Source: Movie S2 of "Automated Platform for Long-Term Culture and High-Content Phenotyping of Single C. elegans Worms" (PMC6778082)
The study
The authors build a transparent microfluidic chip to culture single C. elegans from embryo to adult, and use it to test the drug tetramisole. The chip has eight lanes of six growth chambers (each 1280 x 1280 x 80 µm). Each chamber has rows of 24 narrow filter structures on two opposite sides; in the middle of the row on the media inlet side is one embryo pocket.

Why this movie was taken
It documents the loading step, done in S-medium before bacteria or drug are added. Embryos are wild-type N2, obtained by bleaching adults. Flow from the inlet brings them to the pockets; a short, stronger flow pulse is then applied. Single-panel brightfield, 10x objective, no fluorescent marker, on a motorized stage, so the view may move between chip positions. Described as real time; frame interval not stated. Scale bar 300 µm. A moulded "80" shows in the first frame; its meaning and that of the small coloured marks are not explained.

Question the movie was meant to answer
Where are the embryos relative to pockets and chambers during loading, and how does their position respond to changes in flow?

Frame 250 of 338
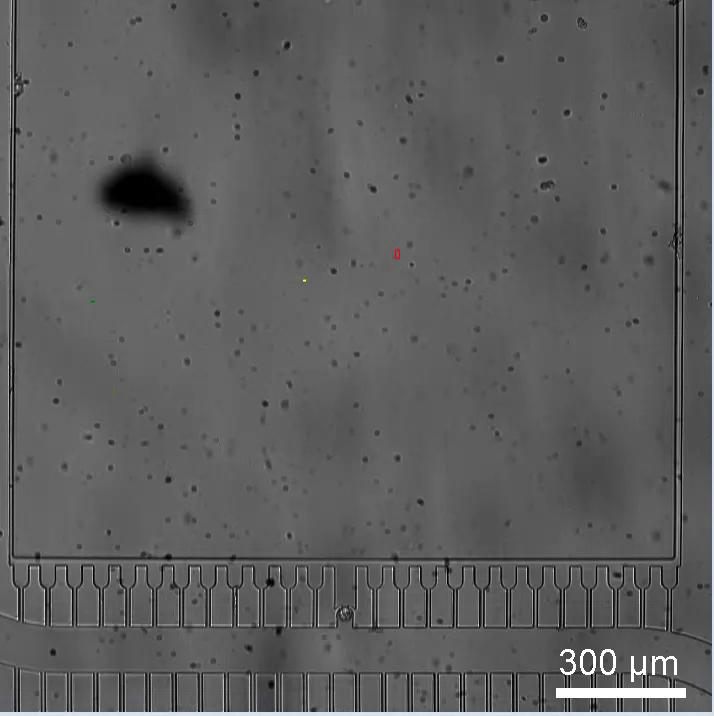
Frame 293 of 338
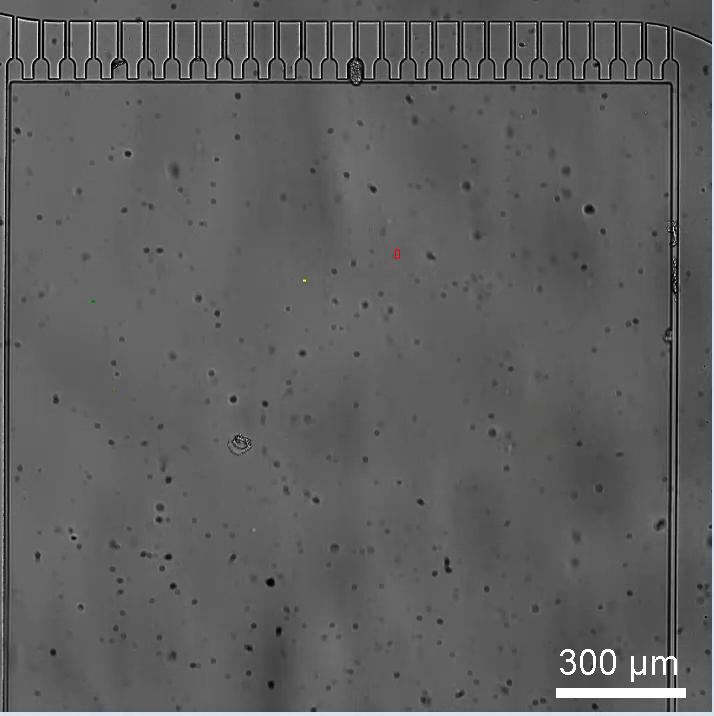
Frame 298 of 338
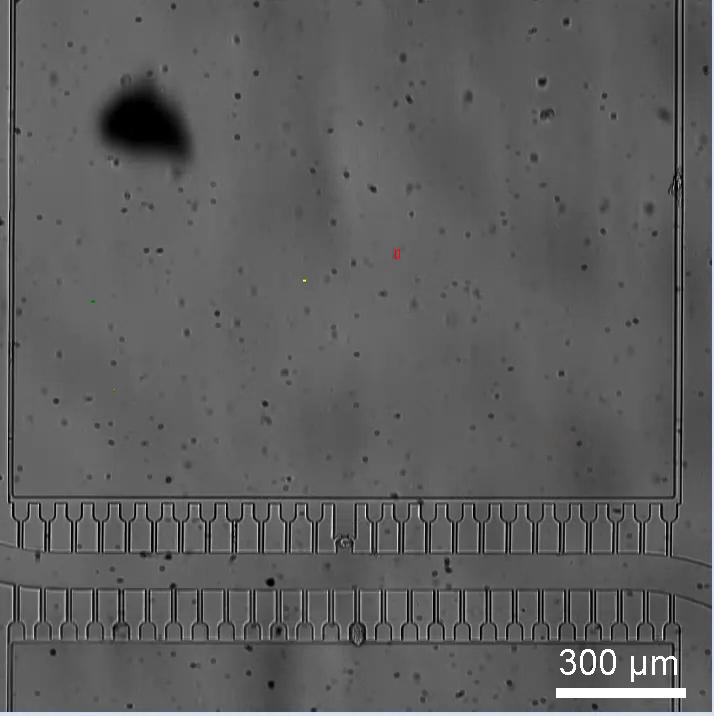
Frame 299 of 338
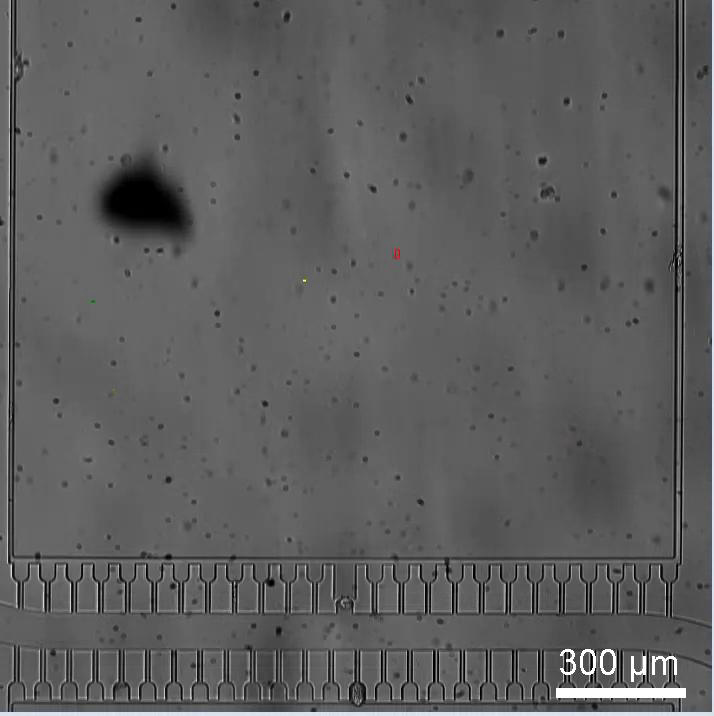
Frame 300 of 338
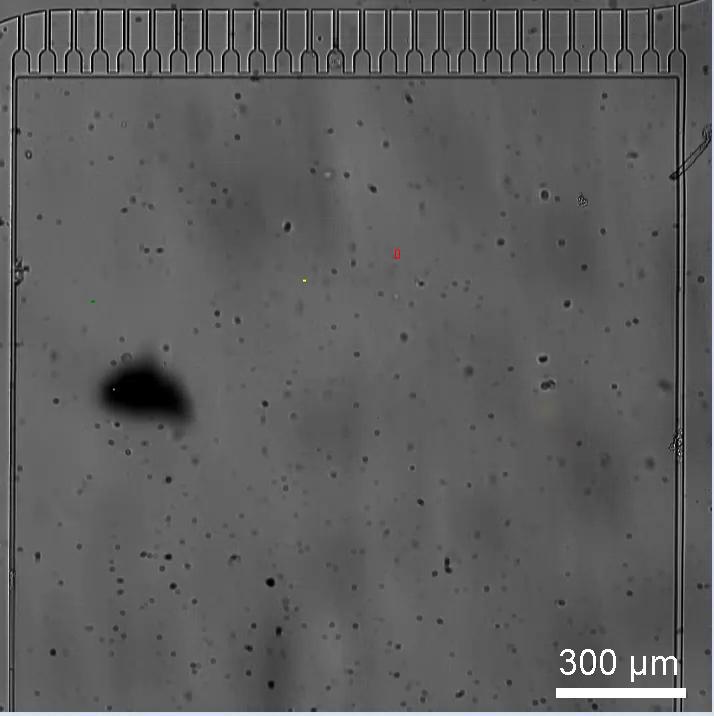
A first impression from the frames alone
One rounded body survives the pulse in its pocket while the other five pockets empty. Frames: the body is about 29 by 26 µm and sits at this pocket before the pulse (frames 87-102) and after it (250-338). The other five pockets are later empty, each with a newly lodged dense body at its chamber's outlet. No dense oval is evident in the fourth chamber or at its outlet. Inference: an embryo standing nearly end-on meets the lips with its whole side instead of a tip, so it needs more deformation. A different explanation is that pockets opening upstream and downstream relieved the pressure before this one yielded. A narrower lip gap or a bleaching remnant is also possible. If pose is the cause, capture orientation decides loading success.

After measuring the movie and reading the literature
One round embryo missed the first loading push
When a burst of flow pushed worm embryos into their chambers, one of six, which looked round, stayed in its pocket; a matching round body is inside that chamber in a later recording, and the authors already say that embryos sometimes stick.

In this chip each embryo waits in a pocket closed by flexible lips until a short strong flow pushes all six into their chambers. The first reader saw that one stayed behind. That is correct: 1 of 6 pockets still holds its body, and 5 of 6 are empty on revisit. At all 5 released chambers an outlet incubator that was empty before now holds a dense body. The fourth outlet gains none; its pale body was already there. The retained body is about 28-30 µm along the flow and does not move during the static end of the movie, to within 0.1 pixel.

What the movie lacks should be said first. Only chamber 6 was filmed letting go, so the order of release is unknown. The later entry of the fourth embryo is not filmed. There is no focal series, and one retained embryo cannot relate pose to success.

The follow-up movie shows a round body at the fourth outlet, in a different incubator from the old remnant, with 6 of 6 outlets marked by the authors' circles. Pocket 4 now holds another, lens-shaped object. Figure 2 of the paper very probably shows this lane: round body in the pocket, round body at the outlet, larva, adult. The simplest reading is a living embryo that was delayed and entered in a later push. That the adult came from this body is inferred.

Is it an embryo on end? The pockets are nominally about 40 µm deep, which by simple geometry argues against a standard embryo standing upright. A later check went the other way: the body at outlet 5 looks round in this movie and oval in the follow-up, so a round view may well be pose. End-on is therefore plausible, and a small round embryo remains possible. Whether pose caused the retention is untested, and a narrower lip gap is neither shown nor excluded.

The authors state an ordinary cause for such events: sticky embryos sometimes could not be dispensed easily. They do not mention that the fourth embryo missed the push called simultaneous. Related work aligns embryos in traps or measures shell strength; I found no test of pose against release. The observation is real, the kind of event is in the source paper, and what is left is one unreported instance and an untested idea.

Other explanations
1. End-on or steeply tilted embryo: pose itself about 50%; pose as the cause about 20%. For: the body at outlet 5 looks round in S2 (about 13-15 px along the flow, frames 235-239) but oval in the same-looking incubator position in S3 (about 20 px, frames 128, 136), and its pocket body was about 19 px long. If it is one embryo, roundness here can be pose. Against: pockets are nominally about 40 µm deep, where a rigid 50 x 30 µm ellipsoid should project about 42 µm (my geometry); body 4 is round in both places seen, pocket and outlet. Also against pose as cause: chamber 5's embryo, the shortest in view, was released.
2. Small, truly rounded embryo (about 30%): round in 2 of 2 places. Against: chamber 5 shows that a round view is weak evidence of a round body; an adult grew in chamber 4.
3. Bleaching remnant (about 10%): refractile, sharply bounded, larva at 8 h in that chamber speak against.
4. Pressure relief by pockets opening first: untested; order not filmed.
5. Narrower lip gap: tip spacing 6.0-6.2 px for pocket 4 after the pulse, against about 7 px in empty pockets 3, 5 and 6, which would favour it; but 8.7 px before the pulse, and the body's own contour contaminates the reading. Not excluded.
6. Repeated-frame, focus or stage artefact: rejected.

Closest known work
Nearest: PMC6778082 (source; opened): Fig. 2 apparently shows this lane, and the text reports sticky embryos not easily dispensed. Left unreported: this missed push, and any relation to pose.
PMC4423638 (opened, passages): 35 x 38 x 35 µm incubators tuned to align non-spherical embryos; capture, not release.
PMC7196560 (opened, passages): eggshell stiffness and puncture, weaker after bleach plus chitinase; no passage through a gap.
PMC9943735 (opened, search words gave no match): spiral single-embryo trap, abstract only.
PMC7870973 (not opened, abstract): particle shape affects clogging; grains, not embryos.

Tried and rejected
Outlet 4's pale body as the missing embryo: present before the pulse. My own argument that depth rules out an end-on embryo: weakened by the round-then-oval body at outlet 5, so the small-embryo reading was lowered. Lip gap: contaminated, readings of both signs. Differencing from frame 304 misled because the field shifts 0.8 px between 304 and 306; redone from 306 with registration. Frame 289 was first taken for pocket 2; it is pocket 3. One crop of outlet 5 (S3 frame 146) missed its target and was not used. Searches on upright mounting, small round embryos and orientation in constrictions gave no direct match.

